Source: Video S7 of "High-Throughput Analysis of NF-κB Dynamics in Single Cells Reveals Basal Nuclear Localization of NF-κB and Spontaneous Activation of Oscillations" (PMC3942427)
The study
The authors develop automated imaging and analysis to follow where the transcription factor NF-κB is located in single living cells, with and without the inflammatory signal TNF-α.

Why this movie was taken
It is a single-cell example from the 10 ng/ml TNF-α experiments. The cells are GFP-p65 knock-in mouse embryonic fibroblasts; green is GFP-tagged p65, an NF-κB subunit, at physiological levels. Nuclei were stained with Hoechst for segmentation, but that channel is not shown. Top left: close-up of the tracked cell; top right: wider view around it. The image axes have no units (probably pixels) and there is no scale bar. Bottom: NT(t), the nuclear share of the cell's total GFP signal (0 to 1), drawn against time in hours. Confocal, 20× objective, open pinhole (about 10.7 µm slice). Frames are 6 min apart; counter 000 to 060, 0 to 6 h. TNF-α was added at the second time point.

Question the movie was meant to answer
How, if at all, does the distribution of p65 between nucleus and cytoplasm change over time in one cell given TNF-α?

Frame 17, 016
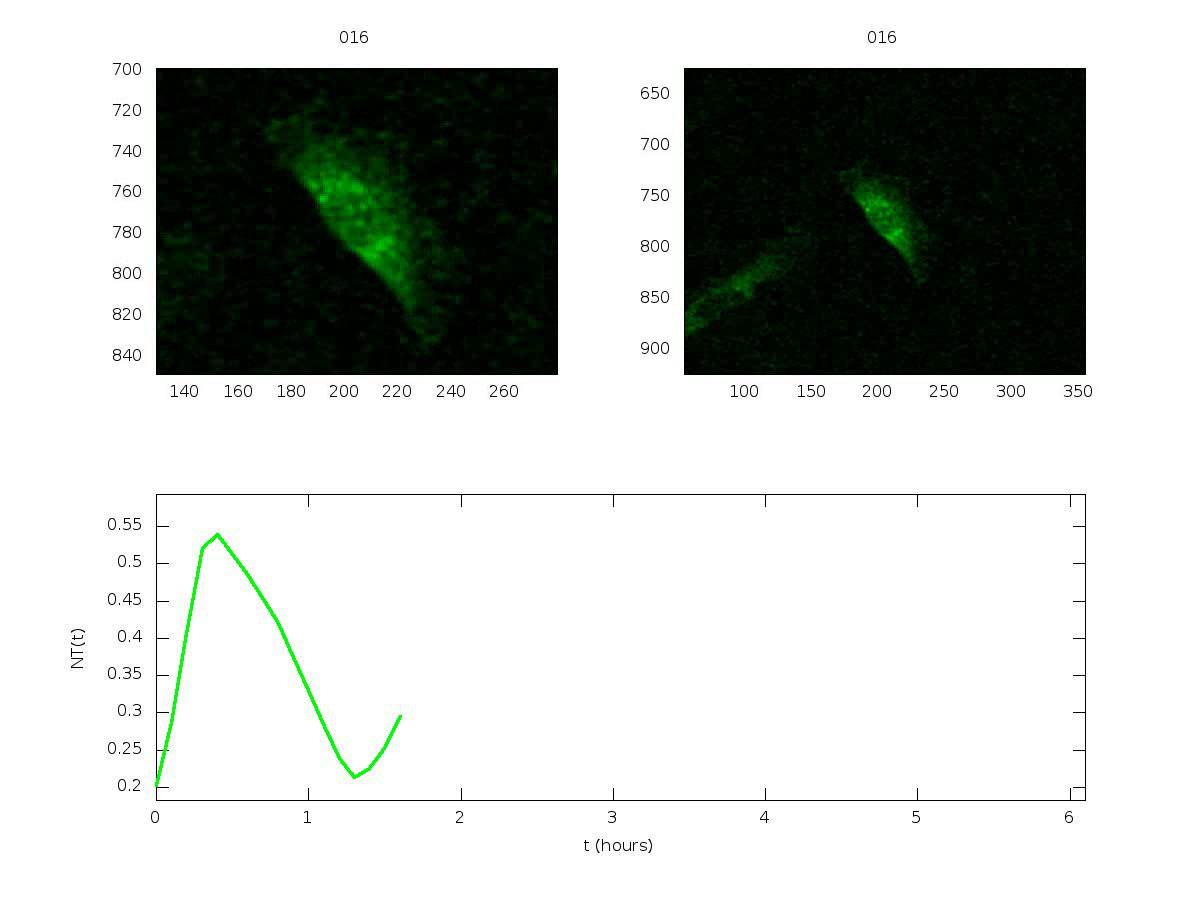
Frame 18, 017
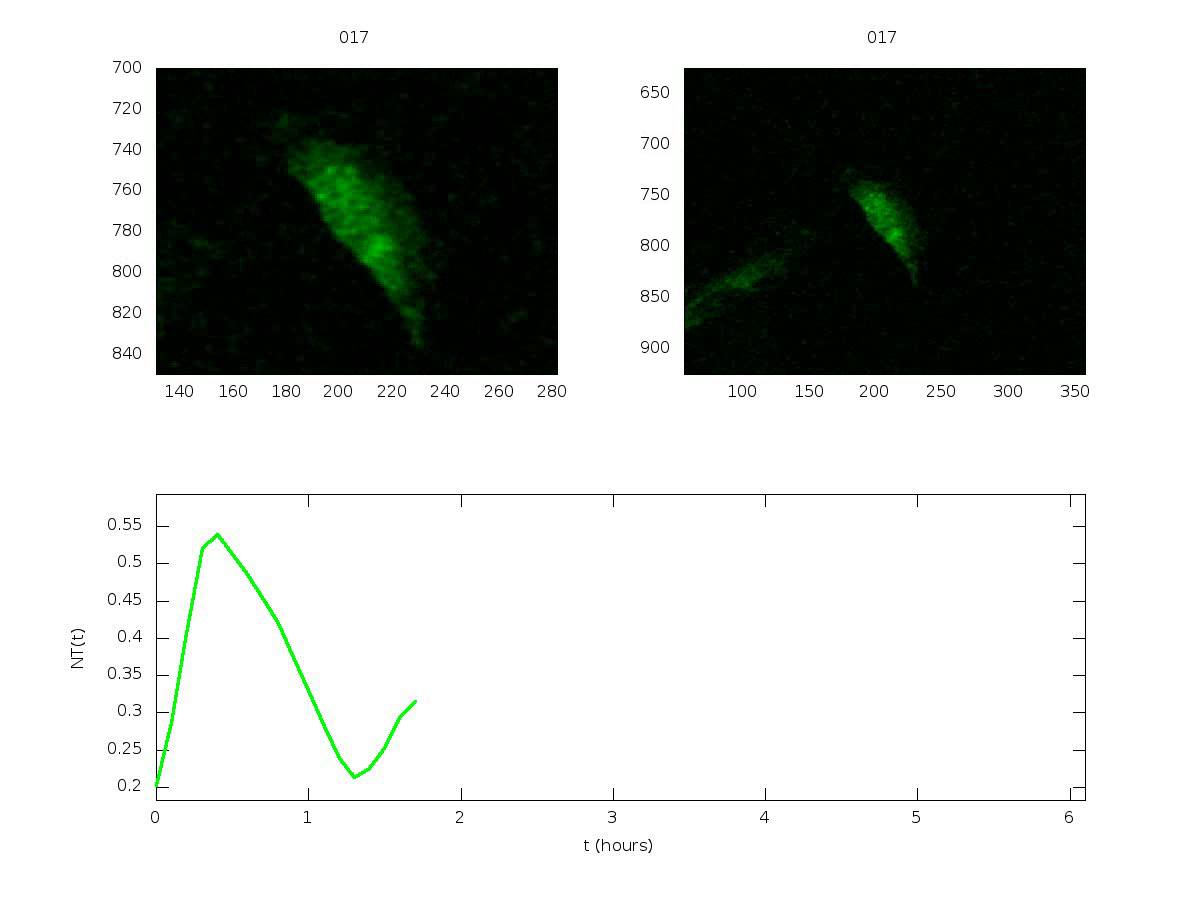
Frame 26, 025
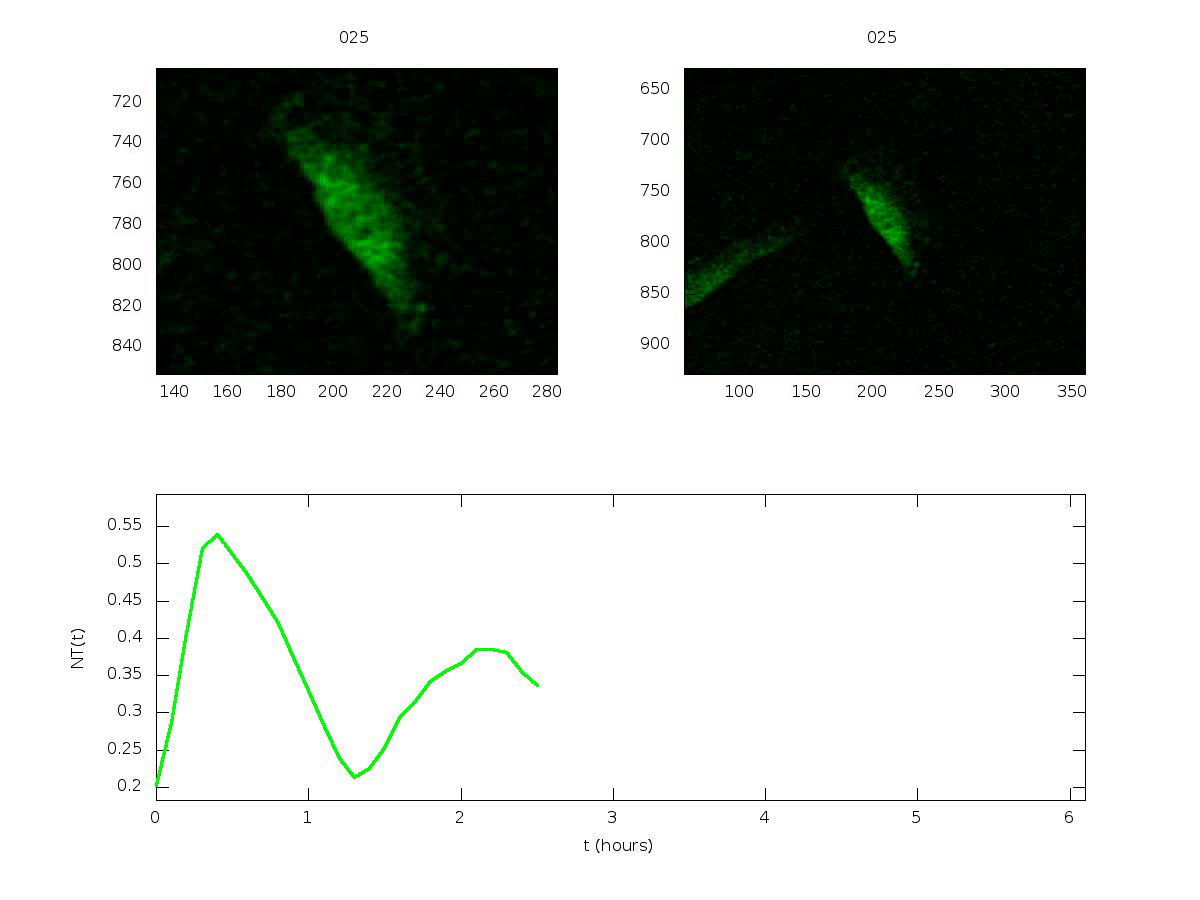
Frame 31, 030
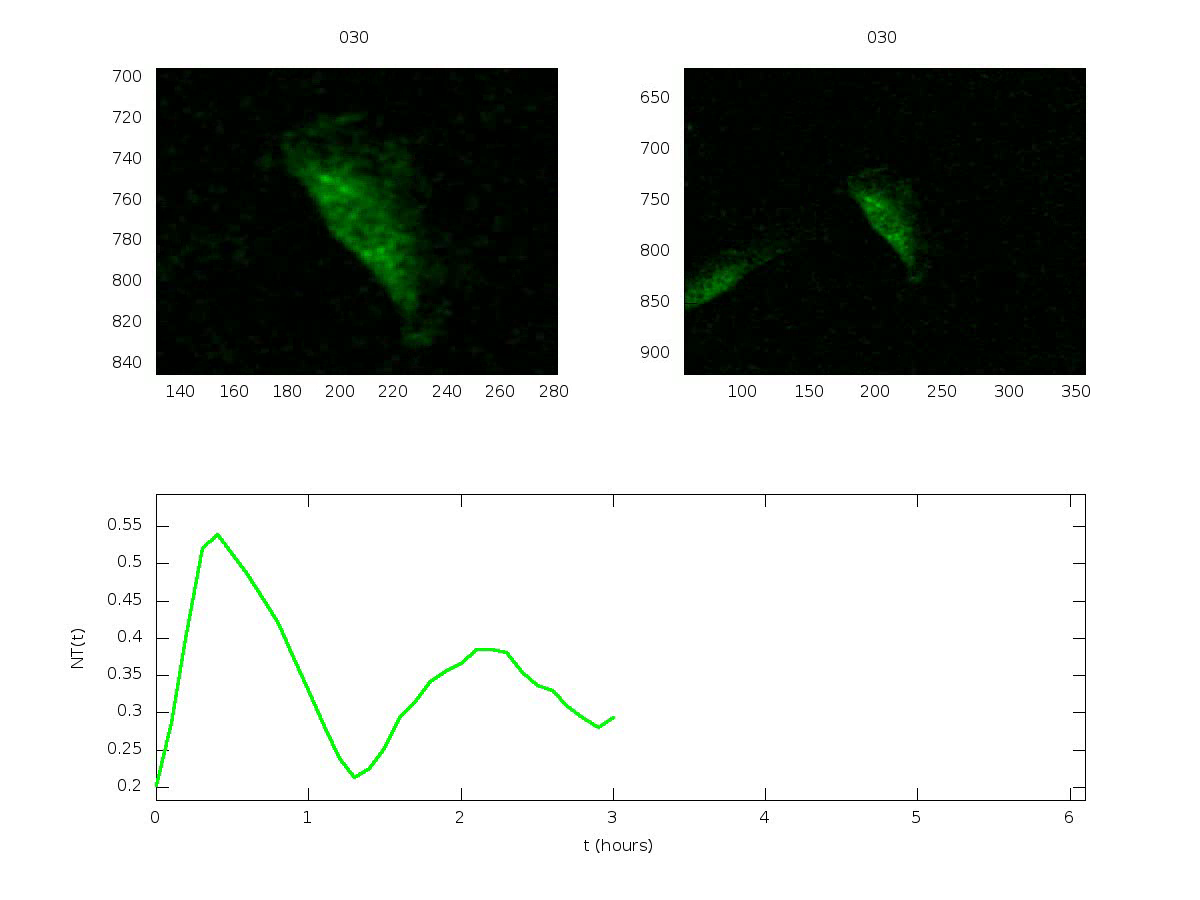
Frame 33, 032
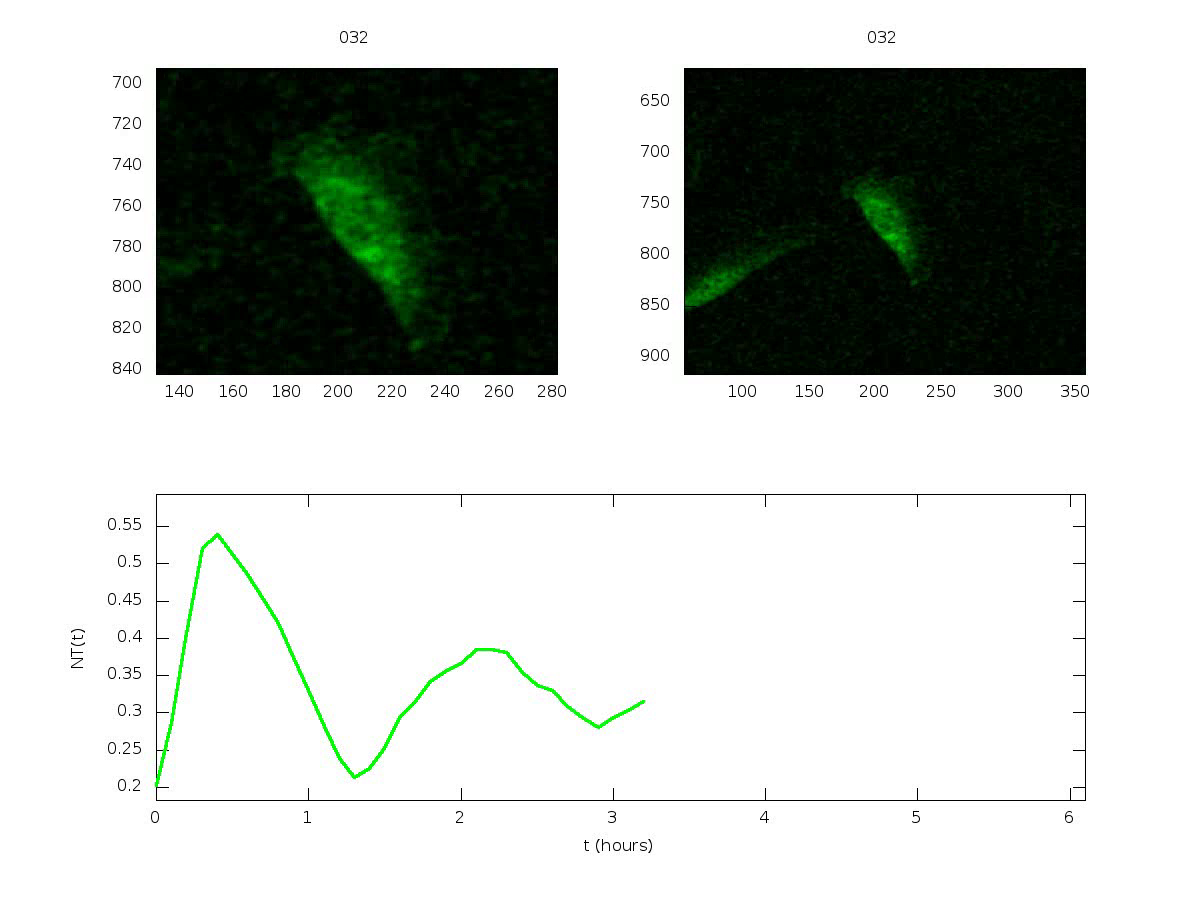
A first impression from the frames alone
Two cells that respond together fall out of step because the neighbour stays emptied of nuclear p65 for longer. Seen: both nuclei fill by clock 002-003 and both lose contrast during the first export. The tracked cell's nucleus is darkest at 013-014 and already refilling at 015-016. The neighbour's nucleus is dark between brighter cytoplasm from about 015 to 020 or later, fills around 022-025, and is its brightest part at about 027-035, when the tracked cell is at or just after its second trough. The timing difference therefore seems to arise mostly in the low phase between pulses, not in the first response. Established: GFP-p65 knock-in fibroblasts become asynchronous after the first peak. Inference: the length of the low phase may depend on how long resynthesised IκBα and damped IKK hold p65 back in each cell. The neighbour's strong second entry also argues that TNF-α was not simply used up in the well.

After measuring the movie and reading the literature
Neighbouring cells drift apart during the empty-nucleus pause
Two neighbouring fibroblasts move p65 into and out of the nucleus together after TNF-α, but one keeps its nucleus empty about half an hour longer, so their second pulses are out of step; across the 8 of 15 cells in that one field that clearly oscillate, the empty pause tends to be the larger source of scatter.

What could not be shown comes first: no movie carries an IκBα, A20 or IKK signal, so the proposed cause is untested; there is only one field; and the field-wide test is significant only at higher thresholds (p=0.67, 0.12, 0.017, <0.001 as the threshold rises).

When TNF-α reaches these fibroblasts, p65 rushes into the nucleus, is expelled as new inhibitor is made, and in many cells returns. The first reader noticed that the tracked cell and its elongated neighbour share the first pulse but not the second, and placed the split in the empty-nucleus phase. The pixels bear that out for this pair.

The S7 side panel cuts into the neighbour's nucleus. Video S5, however, is the whole field of the same experiment, with the tracked cell labelled 026 and the neighbour 031 inside the authors' outlines. My nucleus-versus-cytoplasm index follows the tracked cell's published NT(t) with r=0.90 and the same trough, though it peaks early on the second pulse, so I used threshold crossings.

The neighbour's nucleus fills at 002-003, empties by 013, stays empty through 021, refills from 022 and is fullest at 029, the tracked cell's second trough. In 72 of 72 settings the pair differs by under one frame at first entry and first exit, but by 28-37 min in low-phase length and 33-36 min at second entry.

In the field, 8 of 15 cells have a deep trough and a clear second pulse. Their scatter is about 2 min at entry, 9 at exit and 23 at re-entry; the low phase varies by 17 min and holds 68% of re-entry variance (bootstrap 55-88%). At the lowest threshold this falls to 57% (33-101%), at the highest it is 90%. Slow exit may go with a long low phase (r=0.53, not significant), so a generally slow clock remains possible in the field, though not in this pair. The other seven cells diverge by incomplete first export. S6, S8 and S9 cannot test the point.

Strong late re-entry argues against complete TNF exhaustion by 2-3 h; a spontaneous pulse in the neighbour cannot be excluded.

The paper reports a synchronous first response, later asynchrony and long-tailed peak intervals; Figs S4-S7 add no timing split. The same lab later wrote of asynchrony 'except for the first peak'. What is left is the split into exit and waiting time: a modest refinement, testable on the authors' hundreds of 10 ng/ml traces.

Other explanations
1) Clipping or segmentation artefact: S5 shows the whole cell inside the authors' Hoechst-based outline, with the same result in 72 of 72 settings; about 3%.
2) Focus, bleaching or shape change: shared shifts would hit both cells in the same frames and largely cancel in the ratio; ring-to-filled nucleus is visible directly; about 5%.
3) Difference already in the first response: not in this pair (exit differs by under one frame); in the field, exit time holds 10-43% of re-entry variance depending on threshold.
4) A generally slower cell clock: low phase and exit r=0.53, n=8, not significant, so neither shown nor excluded in the field; not this pair, whose exits match; about 15% as the main field-level cause.
5) Threshold effect: higher thresholds include slow refilling and inflate the low phase (share 0.57 to 0.90); the pair difference barely moves (+35 to +38 min), the field claim does.
6) Neighbour's re-entry is a spontaneous or paracrine pulse: cannot be excluded; the paper reports spontaneous pulses at low rate; about 10%.
7) TNF depletion: strong re-entry makes full exhaustion by 2-3 h unlikely, but TNF was not measured.

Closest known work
Nearest opened: PMC4798970 (Zambrano 2016 eLife, passages): same lab and GFP-p65 knock-in cells, constant TNF; Fig 1E caption says 'asynchrony of the oscillations except for the first peak'; period maximum 90 min. Same: synchrony is lost after the first peak. Left as new: a split of that loss into exit time and low-phase length, not found in the passages read.
PMC2747007 (Sung 2009, opened, passages): knock-in MEFs, 10 ng/ml TNF, 79% oscillate, variable period, median 2.2 h; it illustrates with simulated sine waves how late peaks become unsynchronised. No phase-resolved split in the passages read.
PMC4935804 (not opened, abstract): heterogeneous A20-dependent refractory state for TNF pulses under 100 min apart; pulsed, different measurement.
PMC3694842 (not opened, abstract): dual delayed feedback model.
PMC3942427 (opened): source paper.

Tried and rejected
Measuring the neighbour only in S7 (nucleus clipped). Filling the authors' contours in S5 (broken by text and compression; replaced by a disc beside the label, checked against published NT). Rank correlation of second entry with low-phase length (rho 0.83-0.95): set aside because one contains the other. Proxy second-peak times: not relied on (cell 26 about 3 frames early). Raw nuclear GFP instead of the ratio: gives larger shares (0.82-0.94) but is exposed to bleaching and focus, drops cells at high thresholds (5-7 left), and shows small opposite-sign differences in the pair's exit (-3.5 to -6.4 min). Excluded from timing statistics: cells 2, 5, 8, 17, 27, 28, 32 (no deep trough plus clear second pulse) and 33 (too short). Several labelled cells were tracked by the authors too briefly to use.

